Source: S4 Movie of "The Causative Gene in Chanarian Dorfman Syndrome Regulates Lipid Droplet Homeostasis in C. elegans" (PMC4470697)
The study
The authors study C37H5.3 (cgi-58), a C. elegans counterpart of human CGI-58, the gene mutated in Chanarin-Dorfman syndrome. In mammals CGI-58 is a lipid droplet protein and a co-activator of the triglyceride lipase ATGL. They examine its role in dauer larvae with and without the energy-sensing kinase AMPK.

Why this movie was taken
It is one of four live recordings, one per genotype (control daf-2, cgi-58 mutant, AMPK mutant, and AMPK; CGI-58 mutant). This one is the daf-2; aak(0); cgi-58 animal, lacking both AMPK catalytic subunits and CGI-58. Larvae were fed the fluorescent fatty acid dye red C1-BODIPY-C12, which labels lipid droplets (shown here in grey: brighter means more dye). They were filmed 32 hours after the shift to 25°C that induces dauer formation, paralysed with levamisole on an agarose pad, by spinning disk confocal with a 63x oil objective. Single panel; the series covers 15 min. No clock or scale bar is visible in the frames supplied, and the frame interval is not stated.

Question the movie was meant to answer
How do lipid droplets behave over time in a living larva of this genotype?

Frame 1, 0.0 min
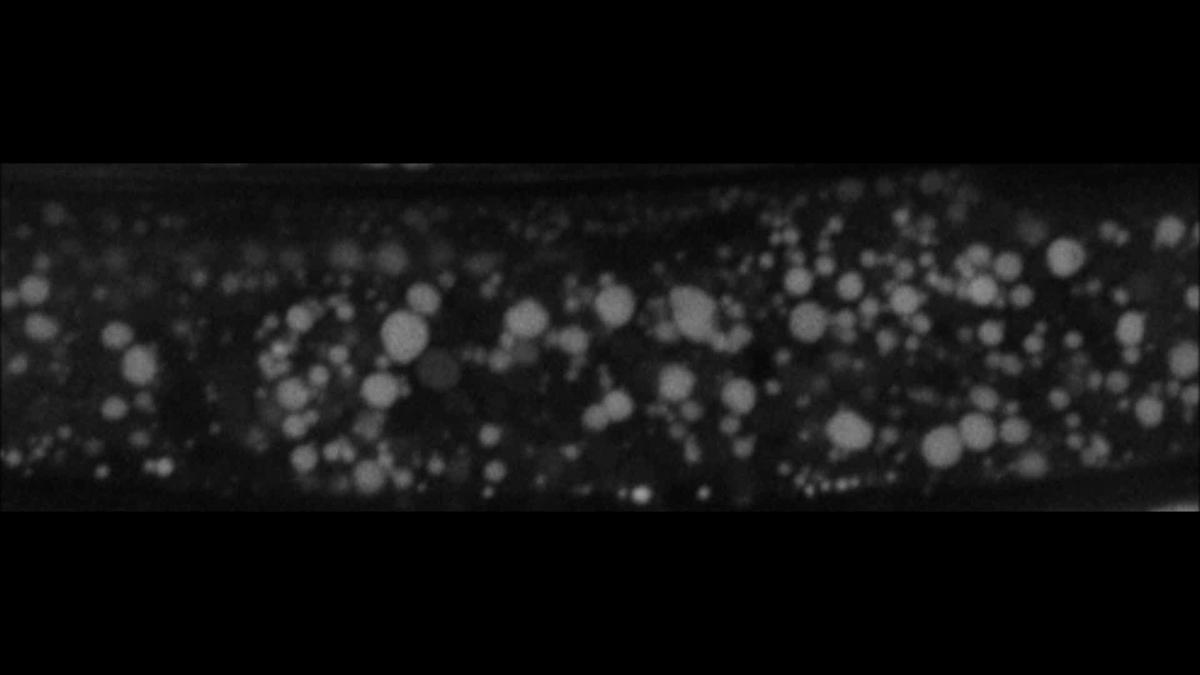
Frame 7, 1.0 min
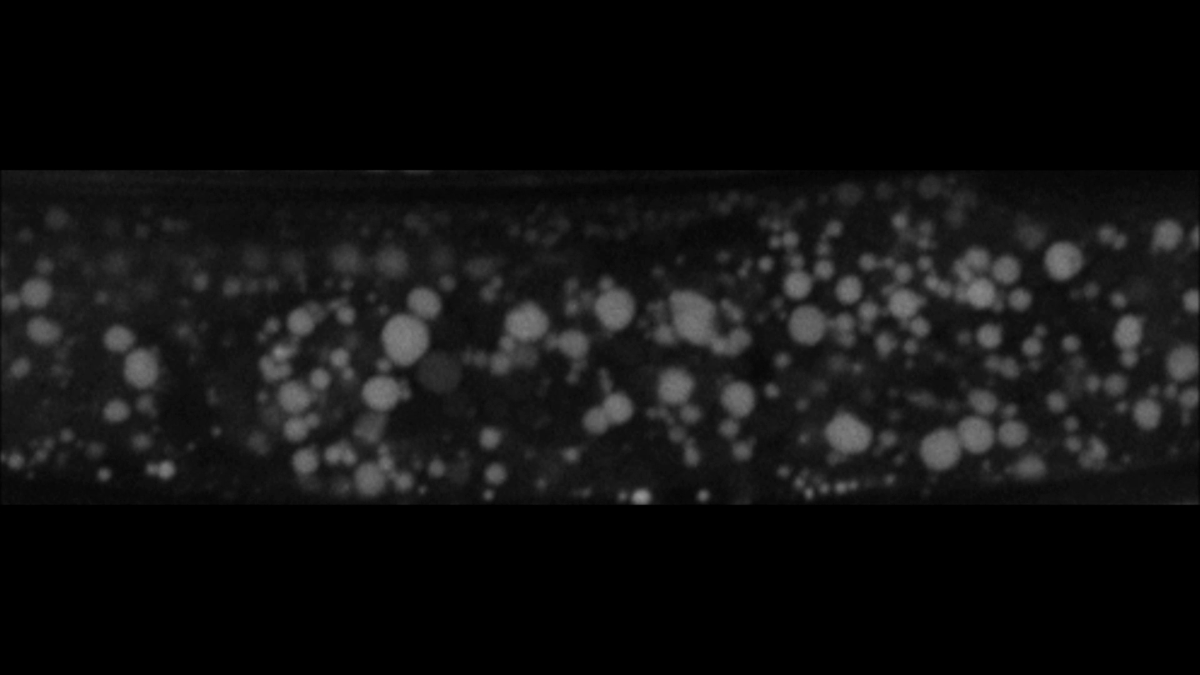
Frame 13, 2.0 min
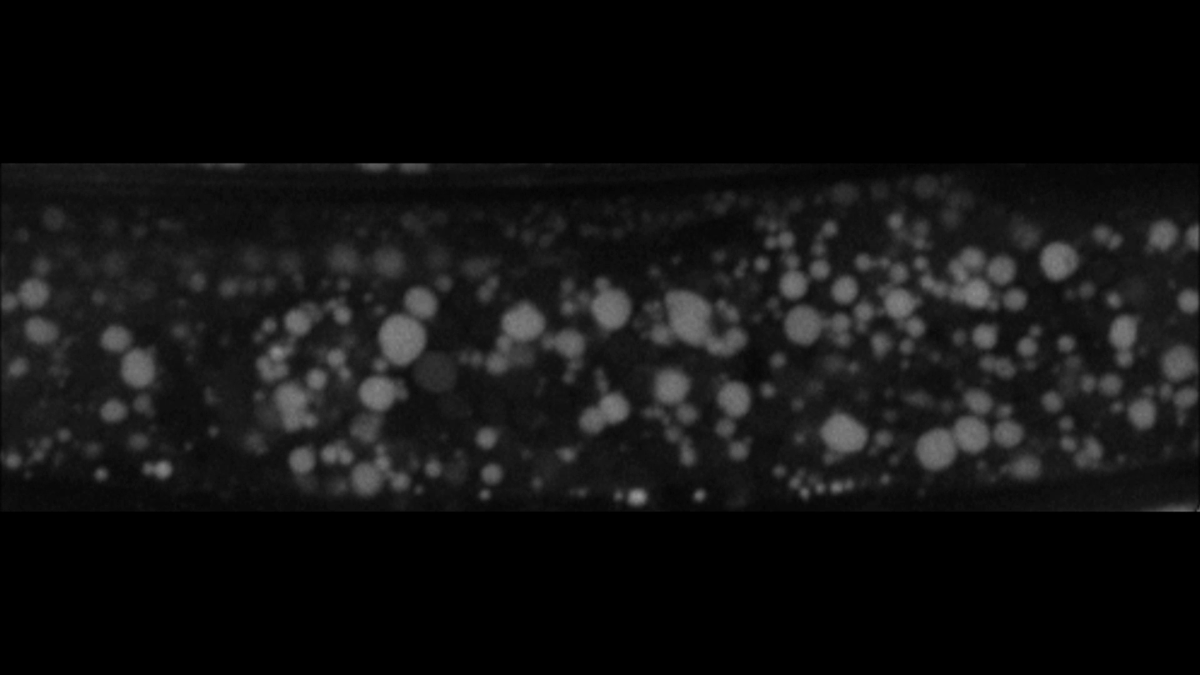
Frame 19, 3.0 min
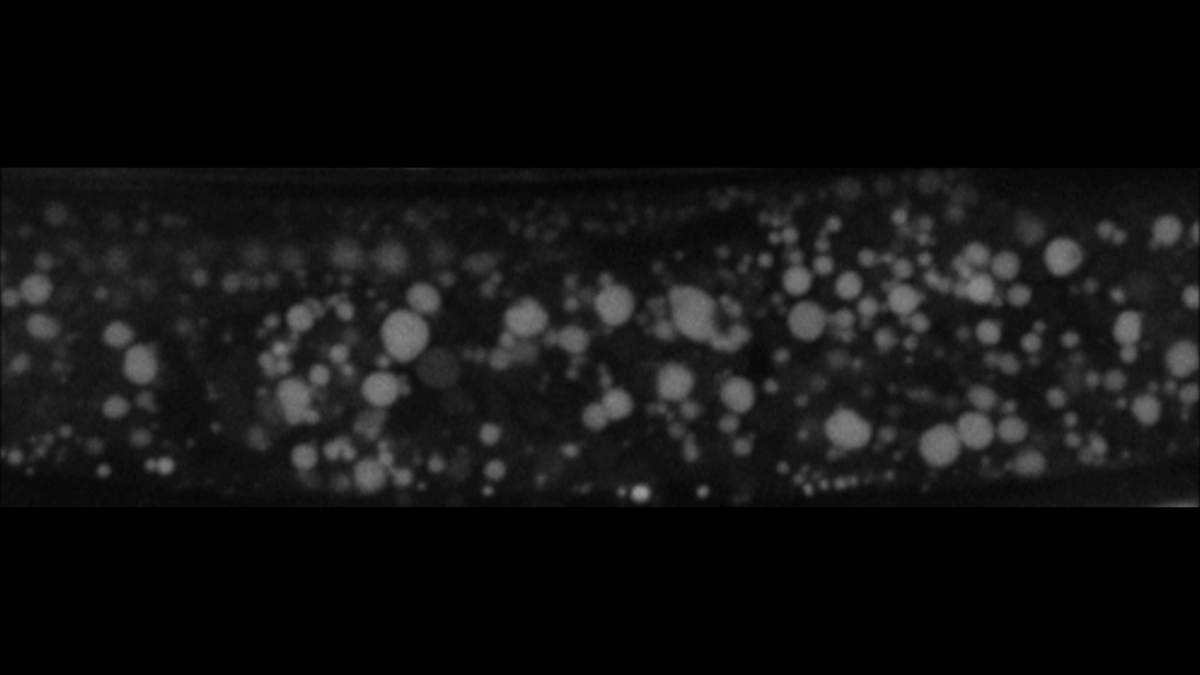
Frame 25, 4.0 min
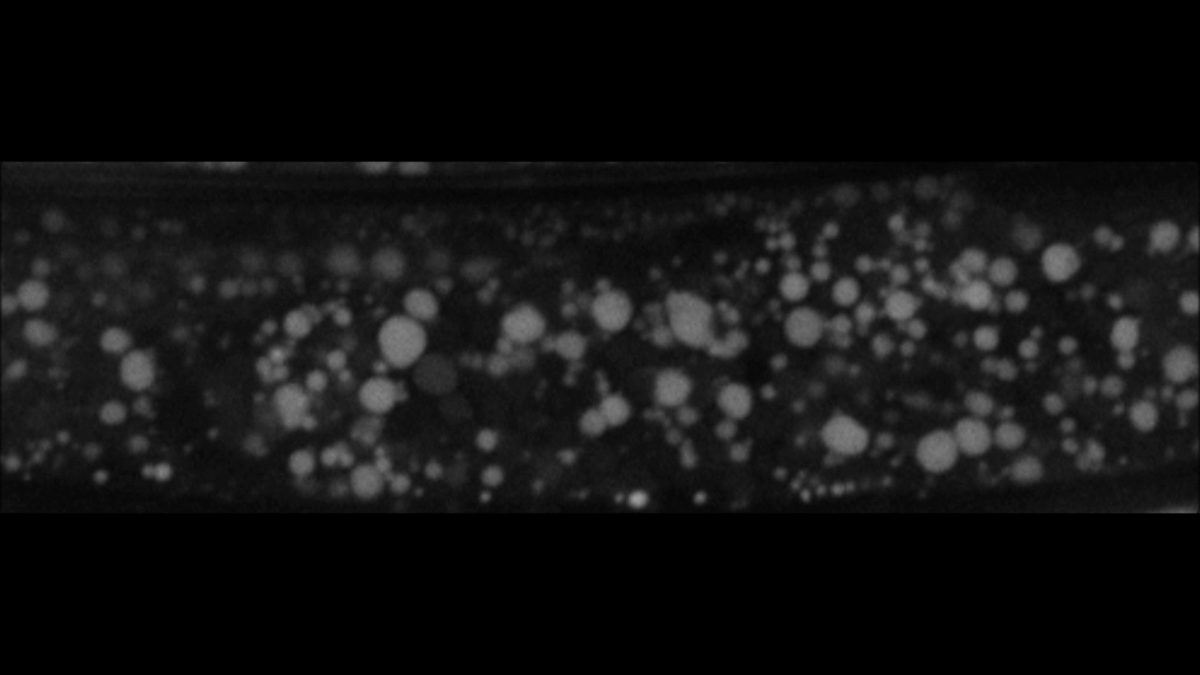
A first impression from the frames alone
Mergers and droplet losses bunch in the second half of the recording. In the events logged in the notes, the first 8 minutes contain the cluster merger (by 2.0 min), one small absorption (by 4.9 min) and one loss (by 6.9 min). From 8.9 to 13.8 min every one-minute step contains at least one: a pair merger plus two tiny losses, two small absorptions, the edge-pair merger, then two more small mergers. Numbers are small and attention may be uneven, but the timing suggests that fusion may be provoked during imaging, for example by light and BODIPY oxidation of the monolayer, levamisole, or hypoxia on the pad, with CGI-58 loss making droplets sensitive. That would change the reading from spontaneous instability to stress-triggered fusion. The cause is inference.

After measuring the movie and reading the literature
Late clustering of droplet mergers fits chance
Fat droplets really do merge in this one worm larva lacking CGI-58 and AMPK, but with 6 of 9 clear events after the eighth minute, where about 4 are expected by chance, the film does not show that merging speeds up.

The mergers in this movie are real, but their late bunching is not established: 6 of 9 clear events fall after 8 min, against about 4 expected. The test that would decide the cause, an animal kept in the dark on the pad, cannot be run here.

The larva lacks CGI-58 and AMPK, and its fat droplets carry a fluorescent fatty acid. The file holds 16 images, one per minute, each repeated six times, so events can be placed only to a minute.

After alignment, a detector of lasting local change followed by inspection gave a cluster merger at 2 min, a small absorption or reshaping at 5, a loss at 7, a pair merger and a tiny loss at 9, a small absorption at 10, the edge-pair merger at 12, and small mergers at 13 and 14. This agrees broadly with the first reader.

With the reader's list (8 of 11 late) and the cut placed after the fact, p is 0.076. Moving the cut by a minute gives 0.16, and tests without a cut give 0.22-0.28. My list gives 0.19-0.72. Allowing for choice of cut gives 0.13 and 0.32. Isolated droplet losses were detected equally at every minute, though mergers in crowds were not tested. Against my reading, every list leans late, as does the area of lasting change, and a tripled rate would be noticed only about 40% of the time. So there is no evidence for acceleration, and no proof of a constant rate.

None of the 3 other movies repeats the pattern. The cgi-58 larva has mergers at 2 and 12 min and a small loss at 5. The control shows no pair merger and the AMPK mutant no event. With one animal each, and assuming the same imaging, light and levamisole alone did not cause fusion there. They could still matter in droplets without CGI-58. Brightness drops after the first image and then does not decline, but correction cannot be excluded.

The best reading is rare fusion at a roughly steady rate. Of 6 clear mergers in the two mutant movies, 4 joined pairs adjacent from the start; the 2-min cluster pair showed a gap just before. Monolayer fusion is the slow step in model droplets; applying that here is inference.

The source paper reports more encounters without CGI-58, live and in isolated droplets, but gives no event times in the passages and in Figs 4 and 5. Provoked droplet fusion is already known from drugs in cultured cells and heat in worm drop-1 mutants. To settle it, tens of events from several animals should be scored blind, with dark controls.

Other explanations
1. Stress during imaging (light, levamisole, hypoxia) speeds up fusion in the mutant, about 10%. For: late-leaning counts in S4 (6 of 9); stress-provoked fusion has precedents, drugs (PMC3009727) and heat in worm drop-1 mutants (PMC4978895). Against: S2 does not lean late, no progressive dimming (correction unknown), and S1 and S3, presumably under the same protocol, have no pair merger, which argues against imaging stress alone. Not excluded: a stress effect that needs CGI-58 loss, or constant stress from minute zero. The deciding test, an unilluminated animal or a change of light dose, cannot be run on these files.
2. Mechanical cascade, one merger shifting neighbours into contact, about 5%. For: local displacement after the t12 merger. Against: late events lie far apart (x about 290, 500, 580, 600, 920 and 960 of 1200).
3. Uneven attention or focus change as the main cause, about 5-10%. For: the reader saw repeated frames as a series; tiny losses may be droplets leaving the plane; S4 blob tracking gives 4 apparent gains as well as 7 losses. Against: automated change detection leans the same way, injection power is flat, and sharpness shows no trend.

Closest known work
PMC4470697 (source, opened): same movie and the same basic finding, more encounters and fusion without CGI-58; timing not treated in the passages read.
PMC4978895 (opened), nearest outside paper: live worm drop-1 mutants, more than 20 fusions recorded after heat, one shown in under 30 s. Same: fusion filmed in a sensitised live worm under a stress. Differs: gene and stress.
PMC3009727 (opened): droplet fusion is rare under normal conditions and rapidly provoked by drugs in cultured cells, with strict criteria for a real merger. Differs: no CGI-58, no worm, no light test in the passages read.
PMC12692553 (opened): monolayer fusion is the rate-limiting step in protein-free droplets and depends on lipid composition; no cells.
PMC4755750 (opened): CIDEA and phosphatidic acid drive slow lipid transfer; differs from the abrupt mergers here.
Searches for light- or dye-induced droplet fusion found no direct match. What is left as new: nothing established; only the untested idea of acceleration by imaging stress.

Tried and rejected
- Treating the 96 frames as independent times: rejected, there are 16 images.
- First registration script returned nothing and was rewritten.
- Tracked-blob counts: S4 losses at 2, 7, 9, 9, 13, 14, 14 and gains at 2, 8, 12, 12; S2 losses at 2, 2, 5, 7 and gains at 2, 2, 3, 14, 14; S1 losses at 9, 12 and a gain at 2; S3 none. Gains and edge sites show this alone is too noisy for timing.
- Raw candidates per minute: one merger yields several, and S1's 54 are mostly slow drift.
- S2 brightness loss at t14: two bright spots dim without merging, so excluded.
- Time bias of the detector: flat at 1.0 for isolated losses, saturated, so it does not test the hard cases.

